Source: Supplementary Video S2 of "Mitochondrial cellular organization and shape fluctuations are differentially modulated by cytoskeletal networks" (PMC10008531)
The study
The authors use cultured, immortalized Xenopus laevis melanocytes, which are large, thin adherent cells, to ask how microtubules, F-actin and vimentin filaments affect the arrangement, shape and movement of mitochondria. They compare control cells with cells in which one of these filament networks has been perturbed.

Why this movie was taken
It is one of three movies used to follow mitochondria and neighbouring microtubules at the same time; the text describes these as control cells, without a cytoskeletal treatment. Green is EGFP-XTP, a Xenopus tau-like protein stably expressed in the cells, marking microtubules. Red is MitoTracker Deep Red FM, marking mitochondria. It is a single two-colour panel of live-cell confocal images at 0.60 frames/s (about 1.7 s apart), 176 frames, a little under 5 min. Pixel size is 0.055 µm, so the 256 by 256 pixel field is about 14 µm wide. No clock or scale bar is visible in the frames supplied.

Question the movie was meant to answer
How do individual mitochondria and the microtubules next to them move sideways over time, and what relation, if any, is there between the two?

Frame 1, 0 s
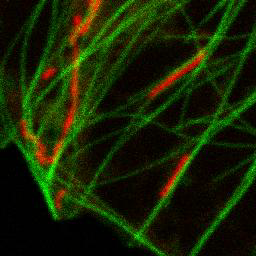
At the thin edge of this melanocyte, mitochondria lie within a sparse microtubule network that could both guide them and push them sideways. In animal cells generally, kinesin and dynein carry mitochondria along microtubules, while motors and actomyosin also bend the microtubules; F-actin and vimentin form a surrounding mesh that can confine or transmit these forces. The experiment asks whether a mitochondrion and its neighbouring microtubule shift sideways together, which would suggest mechanical coupling, or independently.

EGFP-XTP shows microtubules converging on a pointed corner of the cell and following its margin, with more widely spaced tracks elsewhere. The thicker ones are probably bundles, which a tau-like protein may favour. Two isolated mitochondria, roughly 4 and 2.5 µm long, are straight and lie parallel and very close to microtubules, as expected if they are tethered there, although proximity alone does not prove attachment. A much longer mitochondrion, or several end to end, threads through the crowded region, crosses a microtubule bundle and bends sharply near the corner, so its shape probably reflects several contacts. A short mitochondrion sits between tracks, and another occupies the corner's tip. Their retained MitoTracker suggests they were energized when stained. One frame cannot reveal movement; it sets the starting positions.

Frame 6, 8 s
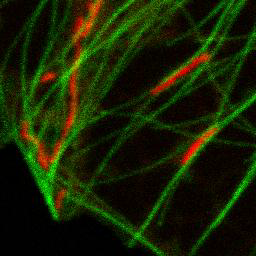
The shorter isolated mitochondrion is being carried along its microtubule bundle, away from the cell margin, almost certainly by motors. It covers about 2.2 µm in 8 s, roughly 0.27 µm/s, at a fairly steady pace and in one direction, which does not fit diffusion. Its neighbouring bundle stays nearly in place, so the mitochondrion slides along the track rather than being swept along with it. As its front reaches the fork, it curves to match the bundle, as expected if it contacts the track at several points.

Cells usually orient microtubule plus ends outward, making dynein the likely motor, although polarity is not marked. Behind it, a thin microtubule now splays from the bundle and seems to lengthen toward the margin, weakly supporting that orientation.

The longer isolated mitochondrion advances only a few tenths of a micrometre, and the threaded one holds its overall shape, probably restrained by its many contacts.

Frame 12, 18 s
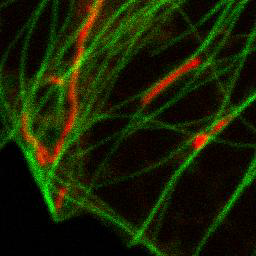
The shorter mitochondrion now shortens as it nears the fork, because its rear keeps moving while its front meets more resistance. The rear advances about 0.9 µm and the front only about 0.2 µm, so its length falls from about 3.1 to 2.4 µm. In these melanocytes mitochondria commonly retract during inward runs, with the rear end faster than the leading end [PMC6013701], so this fits a dynein-driven run. The rear rounds into a bulb where a thin microtubule meets the bundle, and a dim neck separates it from the narrow front by 18 s; a faint neck does not prove fission.

Its MitoTracker signal also rises to about 1.5 times the starting value near 10 s, then falls. No other mitochondrion does this yet and EGFP-XTP stays steady, so focus is an unlikely cause. Dye concentrated enough to self-quench, as far-red cationic dyes can be [PMC12700901], would brighten briefly on leaving its stacked state, so partial depolarization is plausible.

The longer mitochondrion reverses, mostly after 15 s, sliding back about 0.6 µm. Nearer the corner, a short mitochondrion reaches a neighbouring microtubule, and the doubled upper stretch of the threaded one straightens into a single line; fusion is not shown.

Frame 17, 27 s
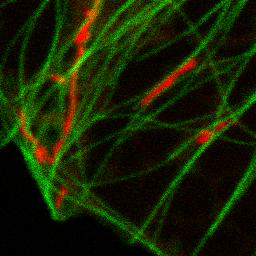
The shorter mitochondrion has nearly stalled, while its rear half catches up slightly. The bulb advances about 0.3 µm by 22 s, then stops; the front barely moves, so the gap narrows. That does not look like two daughters pulling apart, and argues weakly against fission under way. Its MitoTracker signal drops quickly between 23 and 27 s, to about three quarters of the starting value, while the longer mitochondrion stays bright. Loss of this single organelle's potential and escape of dye would explain both the drop and the stall, but the dye is not a calibrated voltage reporter. Below the bulb, the bundle straightens and shifts sideways by about 0.2 µm, while the mitochondrion stays near the fork.

The longer mitochondrion slides back about 0.5 µm by 23 s, then forward about 0.3 µm, probably under opposing motors, beside its flanking microtubule.

The threaded mitochondrion beads above the bundle crossing. Tension or constriction could do this, and so could light stress: red MitoTracker dyes can make mitochondria bead under laser light in fission-blocked fibroblasts [PMC11853634]. Nearby, a free microtubule end extends toward the corner by about 1.2 µm at 0.13 µm/s, a plausible plus-end growth rate.

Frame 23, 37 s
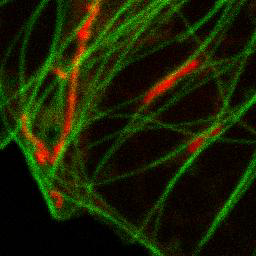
The longer isolated mitochondrion now brightens sharply, the second organelle to do so. Its MitoTracker signal climbs gradually, doubles at about 35 s and is already falling by 37 s, while its flanking microtubule keeps its brightness. The shorter one, which brightened earlier, stays dim. Separate timing in each organelle rules out a change in illumination and suggests that mitochondria are losing membrane potential one by one, probably under light stress, since excited mitochondrial dyes generate reactive oxygen [PMC9146742].

The shorter mitochondrion reverses, with both halves sliding about 0.4 µm back toward the margin, mostly between 27 and 33 s. The halves keep their gap while the bulb lengthens along the fork, so they probably remain connected. The reversal may mean kinesin taking over, or recoil once the inward pull eased. Below the fork, the outer bundle loses signal from the margin inward at roughly 0.2 µm/s, as expected when one of its microtubules depolymerizes, and the remainder bows.

In the corner tip, one end of the small mitochondrion swings about 0.7 µm toward the marginal bundle, mainly between 30 and 32 s, while the other stays nearly fixed, suggesting an anchored end and a new contact. The longer mitochondrion advances only slightly.

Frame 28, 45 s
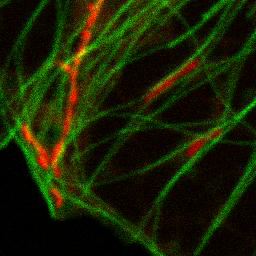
Several mitochondria now shift toward the corner of the cell, probably pulled by outward-directed motors such as kinesin. The arm beside the margin slides about 0.5 µm toward the tip and straightens, mostly after 40 s, while the marginal bundle stays nearly still, so this looks like travel along the track. The tip of the threaded mitochondrion also advances, and by 45 s a short stretch, faintly separated, projects beyond the bend. The two arms therefore look more like separate mitochondria meeting end to end than one sharply bent organelle. The small side mitochondrion drifts about 0.4 µm and touches the threaded one, forming what looks like a side branch; fusion is not shown.

The longer isolated mitochondrion holds its place but fades to about four fifths of its starting MitoTracker signal, completing the brighten-then-dim sequence seen first in the shorter one. The crowded mitochondria near the corner have not dimmed; they are becoming brighter. The shorter mitochondrion stays near the fork and its neck fills in, further weakening the case for fission. Above the longer one, a bright microtubule end advances roughly 1.4 µm along a thinner track, outward, by growth or sliding.

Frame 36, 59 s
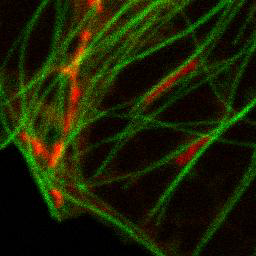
The threaded mitochondrion has probably come apart above the bundle crossing. A gap opens around 47 s and reaches about 1 µm as the inner part withdraws. This may be fission at the beaded stretch, although separate abutting ends being pulled apart would look the same. Its shaft brightens to about 1.7 times its starting MitoTracker signal at 52 s, and the arm beside the margin to about twice at 55 s, before both decline. These crowded organelles now show the change the isolated ones showed earlier, so stress-linked fragmentation is plausible.

The advance into the corner also reverses. The projecting tip withdraws about 0.7 µm, mainly after 50 s, and the bulb of the arm beside the margin backs up about 0.9 µm. That arm shortens and kinks while the marginal bundle barely moves, suggesting compression between opposing motors or contacts. The arms' signals now meet, so their separation is less certain than I suggested.

The shorter isolated mitochondrion slides about 0.7 µm toward the margin as one continuous body, making fission there unlikely. The longer one stays straight while a brighter microtubule end runs outward along its flank without dragging it. Above it, the other bright microtubule end advances about 3 µm, by fast growth or sliding.

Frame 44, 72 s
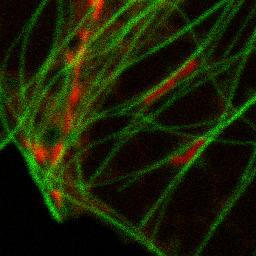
The shorter isolated mitochondrion is changing tracks at the fork, probably because motors on both branches hold it. After about 65 s its outward end slides about 0.5 µm and bends onto the thinner branch, while its body stays along the straight bundle and its inner end retreats about 0.3 µm. Both branches barely shift, so contact with two tracks, not bundle displacement, best explains the bend. Beyond it, the bundle's microtubules behave independently: one end lengthens outward by about 0.7 µm and reaches the marginal bundle, while another strand shortens from the margin inward at roughly 0.2 µm/s. Slow outward lengthening and faster inward loss in one bundle is what dynamic instability of outward plus ends would give.

The small side mitochondrion that had docked on the threaded one now swings inward at the bundle crossing by about 0.7 µm, mainly from 60 to 70 s, and finishes as a nearly detached spot. It had been a separate organelle before it docked, so its departure suggests attachment without lasting fusion. The shaft beside it thins and fades. The bulb of the marginal arm advances about 0.4 µm toward the tip and the arms separate, favouring two abutting mitochondria again. The longer isolated one holds its place.

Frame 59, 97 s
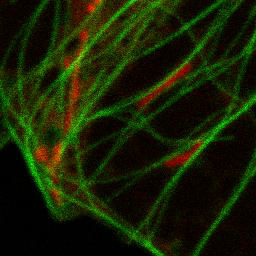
The clearest sideways movement now belongs to a free microtubule, not a mitochondrion. The thin microtubule crossing between the two isolated mitochondria bows outward by about 0.6 µm, mostly between 73 and 78 s, and from about 89 s its far end, beyond the shorter mitochondrion's bundle, lies at least 1 µm farther back, from shortening or sliding. No labelled mitochondrion sits on the bowed stretch, so motors or the surrounding F-actin and vimentin can probably bend microtubules without mitochondrial cargo.

The longer isolated mitochondrion slides about 0.3 µm outward beside its microtubule. The outer end of the shorter one advances about 0.4 µm along the thin branch and its inner end follows by about 0.25 µm; it widens into a wedge across the fork, supporting attachment to both tracks. Its bundle, thinned by the loss seen earlier, regains signal outward from the fork at about 0.1 µm/s from 80 s, like regrowing plus ends.

In the threaded mitochondrion, the bead spreads into a more even, dimmer shaft, so that constriction did not lead to fission. The side mitochondrion stays at the crossing. The marginal arm loses its tail by 77 s and rounds up, while faint mitochondrial signal extends toward the corner tip after 89 s.

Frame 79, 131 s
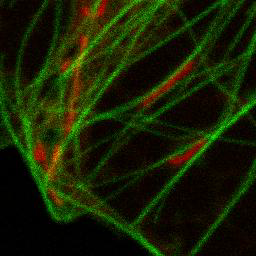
The free microtubule that bowed earlier is now relaxing, and again it does so without a mitochondrion on it. Its far end lengthens by at least 1.1 µm by about 107 s, at roughly 0.1 µm/s. The bowed stretch then separates into two strands and flattens gradually. Straightening alone would release only a few tenths of a micrometre, so growth or sliding must supply the rest. If it is growth, this track is not oriented straight toward the margin, so I should not assume uniformly outward plus ends.

The longer isolated mitochondrion makes a large excursion: it slides about 0.9 µm inward between 97 and 107 s, wavers, and is back by about 122 s, probably under opposing motors. This is axial shuttling along its track, several times larger than any sideways shift it shows. The shorter one creeps about 0.2 µm inward but keeps its wedge across the fork, while its bundle regrows to the margin by about 125 s and the outer foot shifts sideways there, so that lateral motion is again local.

Near the corner, the rounded marginal mitochondrion elongates from about 114 s, and microtubules then gather into a brighter bundle beside it, so bundling did not start the elongation. The faint signal toward the tip is lost, leaving a gap.

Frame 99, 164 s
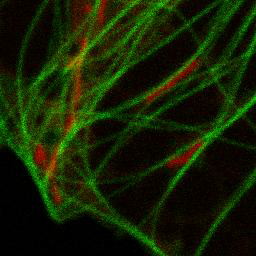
The bundle bearing the shorter isolated mitochondrion thins and buckles, and the mitochondrion does not follow. Between about 145 and 155 s signal disappears from its outer span, as if a microtubule had depolymerized; what remains is thinner and curved, and its foot lies roughly 1 µm along the cell margin. The mitochondrion slides only about 0.15 µm outward and keeps its wedge. Fewer microtubules make a softer bundle, which motors, actin flow or growth against the edge could then bend. A brighter end is already extending outward from the fork by 164 s.

The threaded mitochondrion bows sideways, away from the corner's margin, by about 0.25 µm, peaking at 143 s, and returns by 150 s. A microtubule farther along the margin swings outward by about 0.5 µm in the same seconds, while the rounded mitochondrion nearby barely moves; coincidence does not show that they are linked. The longer isolated mitochondrion slides about 0.3 µm inward beside a nearly steady track.

The side mitochondrion at the crossing elongates along the bundle and slides about 0.4 µm inward, overlapping the threaded one, so it remains motile; fusion is not shown. The corner mitochondrion lengthens toward its neighbour, narrowing the gap.

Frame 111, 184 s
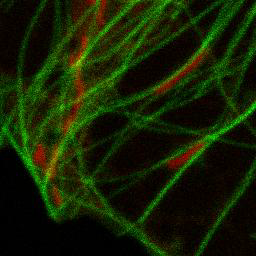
The threaded mitochondrion bends sideways again: its middle moves laterally by about 0.2 µm and kinks where a microtubule bundle crosses it. The shaft was nearly straight at 164 s and bends by about 178 s, while the outer part of that bundle swings to meet the bend. Unlike the brief bow near 143 s, this one persists. Motors or crosslinks there could pull both together, though compression along the mitochondrion could also kink it.

The longer isolated mitochondrion slides about 0.6 µm inward, almost all after 178 s, and bows to match its curved track, so it bends partly by travelling onto a curve.

The buckled bundle is rebuilt rather than simply springing straight. A bright end advances outward along it from the fork at about 0.13 µm/s, nearly reaching the margin by 184 s, and the span behind it is straight, while the faint curved remnant disappears. Steady growth at this rate fits plus ends facing the margin. The shorter mitochondrion hardly moves throughout. Inward of there, a curved microtubule joining the marginal bundle disappears between 168 and 178 s, leaving an end about 2 µm back; roughly 0.2 µm/s suits depolymerization, but detachment or leaving focus is possible.

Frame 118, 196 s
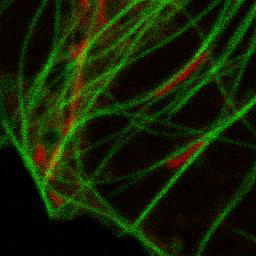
The kink in the threaded mitochondrion is now relaxing, so whatever bent it at the bundle crossing was temporary. It persists until about 193 s, then the shaft straightens within a few seconds as its bend moves back roughly 0.2 µm. Over the same seconds the crossing bundle loosens into diverging strands, as expected if contact there had held the bend. That supports local coupling, though simple release of compression along the shaft would also straighten it.

Farther inward, the side fragment and the tip beside it close up into one oblique body along the bundle, probably by motor-driven sliding; fusion is not shown. The corner mitochondrion pivots, its inner end swinging toward the margin by about 191 s, which reopens the gap to its neighbour.

The bundle holding the shorter isolated mitochondrion regains its marginal contact as its foot extends roughly 0.5 µm, while that mitochondrion stays in its wedge. Diffuse microtubules beside the longer mitochondrion gather into a sharper bundle, yet it barely shifts, so bundling nearby need not move it.

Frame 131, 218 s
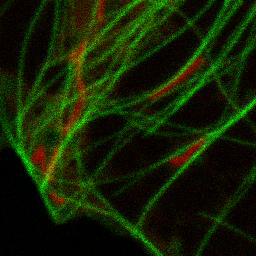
The threaded mitochondrion kinks again after relaxing, so its sideways bending near the bundle crossing recurs. Its shaft stays nearly straight until about 210 s, then the middle shifts about 0.3 µm away from the corner's margin by 216 to 218 s. The neighbouring microtubules are rearranging too: the broad bundle on its margin side loosens into thinner strands, and one bends toward the inner crossing. Much of that loosening precedes the kink, so altered microtubule forces could contribute, although compression along the shaft would look similar.

A microtubule tip beyond the isolated mitochondria advances about 2.2 µm at a steady 0.1 µm/s and passes over another microtubule without stopping, as expected for plus-end growth. It runs roughly parallel to the margin, so growth here is not always outward.

The shorter isolated mitochondrion's bundle starts losing signal from its outer span at about 210 s, having been rebuilt shortly before, and the thinner remainder bows with its foot shifting about 0.3 µm. Thinning and bending have now come together again, which fits loss of stiffness as microtubules depolymerize. The mitochondrion creeps only about 0.2 µm inward. The longer one slides about 0.3 µm outward along its track.

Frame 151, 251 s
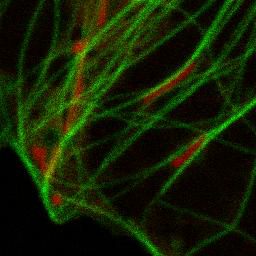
A microtubule now kinks sharply where another microtubule crosses it, with no labelled mitochondrion there, so crossing contacts can bend tracks without this cargo. Beyond the isolated mitochondria, the once-straight track bends mainly between 223 and 235 s, and its crossing point shifts sideways by about 1 µm. A crosslink or motor at the crossing probably transmits force, though compression with the contact acting as a pivot is possible. Meanwhile the crossing microtubule's tip advances about 2.4 µm to the shorter mitochondrion's bundle, slightly slower than before at about 0.07 µm/s.

That bundle completes its latest collapse: its signal recedes from the margin toward the fork at about 0.2 µm/s, leaving almost nothing but a faint curved strand in the outer span by 230 s. Such an ordered retreat points to depolymerization more than to loss of focus. The mitochondrion keeps its place at the fork, so it does not need a full-length bundle to stay there. The longer one slides about 0.4 µm outward, with a brief reversal near 235 s.

The threaded mitochondrion's kink relaxes, with a partial return at 230 s, and its middle moves back about 0.2 µm. By 240 s a sharper microtubule runs along its margin side, perhaps helping hold it straight. The side mitochondrion at the outer crossing rounds up, and so does the mitochondrion in the corner's tip.

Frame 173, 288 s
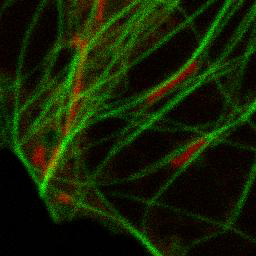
Both isolated mitochondria make a brief inward run along their tracks, a sign that motors probably still act on them. The longer one slides about 0.5 µm inward by 267 s and is back by 272 s. The shorter one, after long holding at the fork, slides about 0.45 µm inward between 255 and 268 s and returns by 277 s. The near coincidence may reflect a shared pull or load in the cell, or chance; either way the fork retains the shorter one loosely rather than rigidly.

The small mitochondrion in the corner's tip stays put until about 270 s, jumps roughly 1 µm inward by 275 s, then slips back about 0.5 µm and remains elongated. Microtubule signal in the tip fades after 270 s, receding about 1.7 µm along one side, so shortening or loss of tracks may have freed it, although motor switching alone would suffice.

The crossing microtubule's tip advances another 2.5 µm, passing through the shorter mitochondrion's bundle without being blocked. That bundle's outer span partly returns and bends at the crossing, while its inner span bows about 0.4 µm sideways. The threaded mitochondrion stays nearly straight while the inner crossing bundle splays into strands, so neighbouring microtubules can rearrange without moving it.

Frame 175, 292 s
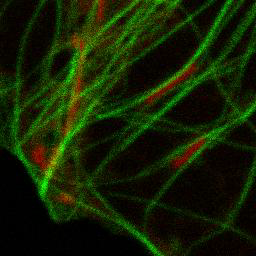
The system barely changes over these last few seconds: mitochondria hold their positions while the microtubules around them keep rearranging. Around the threaded mitochondrion, strands on its margin side spread apart, widening the space between them by about 0.3 µm, and the track serving the longer isolated mitochondrion sharpens near the crowded region. Neither mitochondrion clearly shifts sideways, again suggesting that contacts transmit force only intermittently.

The shorter mitochondrion keeps its wedge at the fork. Beyond it, the bend in the outer span moves a few tenths of a micrometre outward, past the crossing microtubule, so that crossing is probably not a fixed pivot. The corner-tip mitochondrion lengthens slightly, too little to identify a cause.

Across the movie, travel along microtubules was the larger mitochondrial motion. Sideways shifts were small, reversible and sometimes shared with adjacent microtubules, consistent with conditional local coupling. Without perturbations, these control data cannot separate motors from F-actin or vimentin forces.

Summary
Mitochondria at this melanocyte's edge travel along microtubules, probably driven by motors, while contacts with the tracks bend, hold or release them. By 8 s the shorter isolated mitochondrion had run about 2.2 µm inward at 0.27 µm/s. It shortened by about a quarter as its rear caught up, stalled at a fork by 27 s, slid back, and from about 72 s straddled both branches to the end, apart from a 0.45 µm excursion near 268 s. The longer one shuttled along its track by up to 0.9 µm.

From about 10 s, mitochondria brightened one after another and then dimmed, probably losing membrane potential. The threaded mitochondrion separated above a bundle crossing around 47 s, by fission or parting of abutting ends; its shaft bowed at 143 s, 178–193 s and 218 s, straightening each time. The shorter mitochondrion's bundle repeatedly lost its outer span at about 0.2 µm/s and regrew toward the margin at about 0.1 µm/s, so its plus ends probably face outward. After 270 s microtubule signal faded in the corner as the small mitochondrion there jumped about 1 µm inward.

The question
The movie answers this partly. Mitochondria shifted sideways by only about 0.2–0.3 µm, whereas unloaded microtubule stretches moved up to about 1 µm. The best case for coupling is the longer mitochondrion: it and its flanking microtubule drifted sideways together by about 0.2 µm over the movie, and their rapid sideways fluctuations correlated (r about 0.6), unlike those of a track about 0.9 µm away (r about 0.1). Optical overlap between the labels could inflate this. The threaded one bent as crossing bundles rearranged (178–196 s). Other microtubules moved alone: a free one bowed (73–78 s), and the shorter mitochondrion's bundle bent as it thinned (145–164 s) while its mitochondrion stayed at the fork. Coupling therefore looks local. With few organelles and no perturbation, its cause remains unknown.

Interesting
1. The shorter mitochondrion remained at a microtubule fork for over 200 s, even when its bundle's outer span had nearly vanished. Opposing motors on two tracks, or an anchor, could hold it. I am confident of the retention, not of its cause. Cutting one branch with a laser, or acutely inhibiting dynein or kinesin-1, would test this.

2. Several mitochondria brightened 1.5- to 2-fold and then dimmed, each at its own time: the shorter at 10 s, the longer at 35 s, the threaded one and marginal arm at 52–55 s. The microtubule label stayed steady. Release of self-quenched MitoTracker during light-induced depolarization is my leading explanation, with moderate confidence; focus and shape changes may contribute. If so, later motion may come from stressed organelles. Lower light with a matrix fluorescent protein and a calibrated potential dye would test it.

3. A microtubule tip advanced about 2.2 µm at 0.1 µm/s by 218 s, roughly parallel to the margin, then crossed a bundle by 288 s. Peripheral tracks may therefore offer mitochondria several directions. Plus-end growth is likely, but sliding is possible. EB1 comets with photobleached marks on the microtubule lattice would distinguish them.

